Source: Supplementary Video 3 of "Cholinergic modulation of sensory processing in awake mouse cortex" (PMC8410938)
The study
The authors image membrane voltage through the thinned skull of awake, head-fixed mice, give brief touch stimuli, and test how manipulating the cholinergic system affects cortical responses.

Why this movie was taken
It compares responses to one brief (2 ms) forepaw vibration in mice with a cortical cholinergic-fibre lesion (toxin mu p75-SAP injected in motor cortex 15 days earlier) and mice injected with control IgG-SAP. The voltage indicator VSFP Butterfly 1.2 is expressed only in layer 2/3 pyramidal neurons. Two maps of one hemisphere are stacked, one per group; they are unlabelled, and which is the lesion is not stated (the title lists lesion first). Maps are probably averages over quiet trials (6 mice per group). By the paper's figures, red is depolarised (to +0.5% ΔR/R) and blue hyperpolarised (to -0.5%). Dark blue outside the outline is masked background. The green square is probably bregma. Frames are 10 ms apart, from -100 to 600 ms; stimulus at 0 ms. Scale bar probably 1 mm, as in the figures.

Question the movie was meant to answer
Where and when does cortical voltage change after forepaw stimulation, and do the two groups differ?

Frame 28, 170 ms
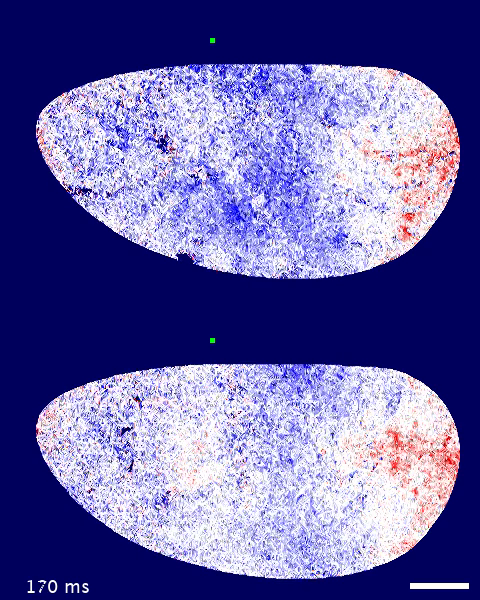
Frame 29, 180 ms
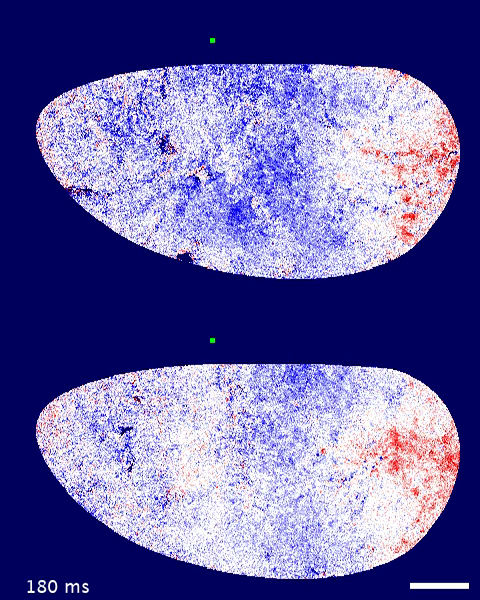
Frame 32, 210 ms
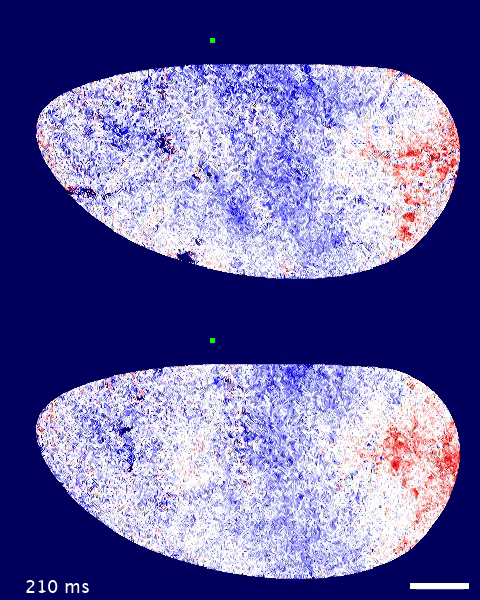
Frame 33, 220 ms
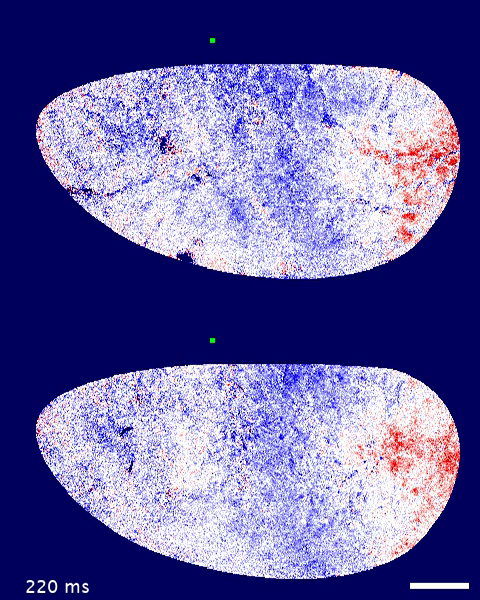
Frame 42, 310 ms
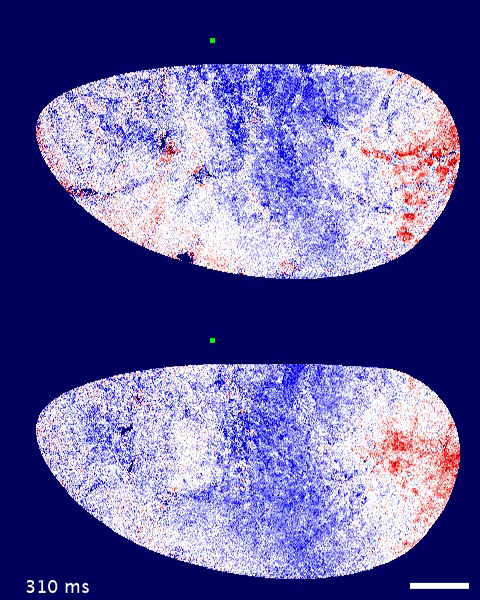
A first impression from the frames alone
The patch spared from late hyperpolarisation sits where the early response lingered longest, and may never have joined the suppression. In the lower group, faint depolarisation at 110-140 ms shrinks to a patch inside the earlier response area. That patch stays near baseline while frontal, lateral and posterior neighbours turn negative, then rises to weakly positive (about +0.02%) by 600 ms. The earlier notes describe the island mainly after 300 ms, but the frames suggest continuity from about 120 ms. In the upper group a narrower strip is only less negative than its surroundings. Inference: local recurrent or thalamic drive could be held up at the sensory-motor border while the rest of the network loses drive, a local trace of the tap. Against this, a similar late layout follows whisker stimulation in the companion movie, so it could be a fixed property of this cortex or optics.

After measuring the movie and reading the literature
Spared patch lies near the injection site
After a paw tap, a small patch of mouse cortex seems to escape a slow signal drop, but it lies near the point where every animal in this movie was injected through a drilled hole and is missing from maps of uninjected animals, so a surgical or optical mark is more likely than a lingering trace of the tap.

Not testable here: blank trials in the injected mice, raw fluorescence, and single-mouse maps after 180 ms. The cause below is therefore an inference.

The pale patch itself is real in 2 of 2 maps of this movie. In the lower map, the IgG-saporin control group by Fig. 4e, a patch medial to the forelimb focus stays near zero while its neighbours fall, ending at about +0.02% against -0.08 to -0.23%. The lesion map has a weaker version at nearly the same place, but there it goes negative at about 180 ms.

The continuity claim is half right. Contrast at the patch never vanishes in the control, but until 250 ms the strongest contrast is on the forelimb focus. Only after 300 ms is it centred on the island, some 0.3-0.5 mm more medial.

Uninjected mice do not show it. In 0 of 3 usable maps (two forepaw, one whisker) is there late contrast at this place: 0.001, -0.006 and -0.018, against 0.130 and 0.114 in the injected groups. These maps share one cohort, and errors are over pixels, so this is two injected groups against one set of mice. The blue band and posterior red patch do recur, and no-stimulus traces drift down, so the surrounding fall is partly drift.

The clearest difference between the movies is surgery. Every mouse here was injected through a drilled hole 0.3 mm anterior and 1.5 mm lateral to bregma. Depending on which stated scale is right, that point is 11-24 pixels from the island's centre in control and 7-12.5 in lesion, with chance levels of 0.4-4.6%; the forelimb focus is 29-41 pixels away. The contrast climbs to the last frame without relaxing.

Several measurements go against this account. The patch depolarises normally and is not noisy or masked. Its control pre-stimulus slope is not clearly different from its surround. In individual maps only 2 of 12 injected mice show a round hole, and neither is within 0.3 mm of the stated coordinate by eye; about 3 of 12 show residual warm patches, some too lateral. The site is also close to the sensory-motor border. A real tissue effect of the needle, or an unrelated cohort difference, remains possible.

The paper plots the patch in Fig. 4e without comment. The safe conclusion is a caution: late maps of the injected cohort contain a local feature near the injection coordinate that uninjected cortex lacks. It is not good evidence for a lingering trace of touch. Blank trials from these same mice would decide.

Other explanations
1. Tap-specific drive held up at the sensory-motor border, about 10%. For: normal early response; control never clearly negative; control pre-stimulus slope not clear. Against: 0 of 2 uninjected forepaw maps show it; 1 of 2 injected groups goes negative there; centre differs from the lingering focus; ramp does not relax. Test needed: blank trials in the same mice (not available).
2. Real local change of L2/3 tissue from needle or saporin injection, about 12%. For: same position and group evidence as the best explanation. Against: no direct evidence. Test needed: histology or recordings at the track (not available).
3. Fixed property of this cortex or optics in all mice, about 3%. The posterior red patch and blue band recur in the other control maps; the island does not.
4. Cohort difference unrelated to injection (few mice dominate, vessels, window quality), about 10%. For: 2 injected groups versus effectively 1 uninjected cohort; only about 3 of 12 single mice show residues by eye; no hole seen at the coordinate. Against: both injected groups agree in position.
Drift: whole-map signal falls before the response in all 5 usable maps (-0.05 to -0.16 %/s) and no-stimulus traces in Fig. 1d drift down, so the surrounding fall is partly drift.
Weak residue: uninjected forepaw contrast rises slightly at 300-600 ms (0.101 and 0.062 %/s; whisker -0.015), ending at about zero, a recovery and not an island.

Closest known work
PMC8410938 (source, opened): plots the patch in Fig. 4e and states the injection coordinate; does not connect or comment on them. New here is only that link, as a caution. PMC6086870 (opened, passages), nearest other paper: Butterfly-type voltage imaging in awake mice after whisker puffs; reports area-restricted sequential hyperpolarisation and negligible bleaching; same kind of late negative signal, no injection, no spared forelimb patch in the passages read. PMC10253917 (opened, passages): same indicator; equalised ratio removes the dominant haemodynamic signal, which argues somewhat against a simple blood artefact; no tactile maps. PMC11782206 (search abstract only): widefield calcium imaging after a much larger M1 injury; a lead for rival 2. PMC6370338 (search abstract only): higher-order thalamus gives delayed L2/3 depolarisation in S1; a lead for rival 1.

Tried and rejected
Island predicted by pre-stimulus slope: in front of the posterior patch r = 0.20 (control) and 0.42 (lesion), so drift alone does not give the layout. Late copy of the early response: r = 0.39 and 0.33 only. Noise hotspot or masked hole in the average: baseline SD is lower than the ring and no site pixel is masked. Round holes as direct proof of the injection site: rejected after measuring their positions by eye, neither is within 0.3 mm. A first guess at bregma was wrong and was corrected by detecting the green square. A literature search for burr-hole imaging artefacts returned only clinical papers.

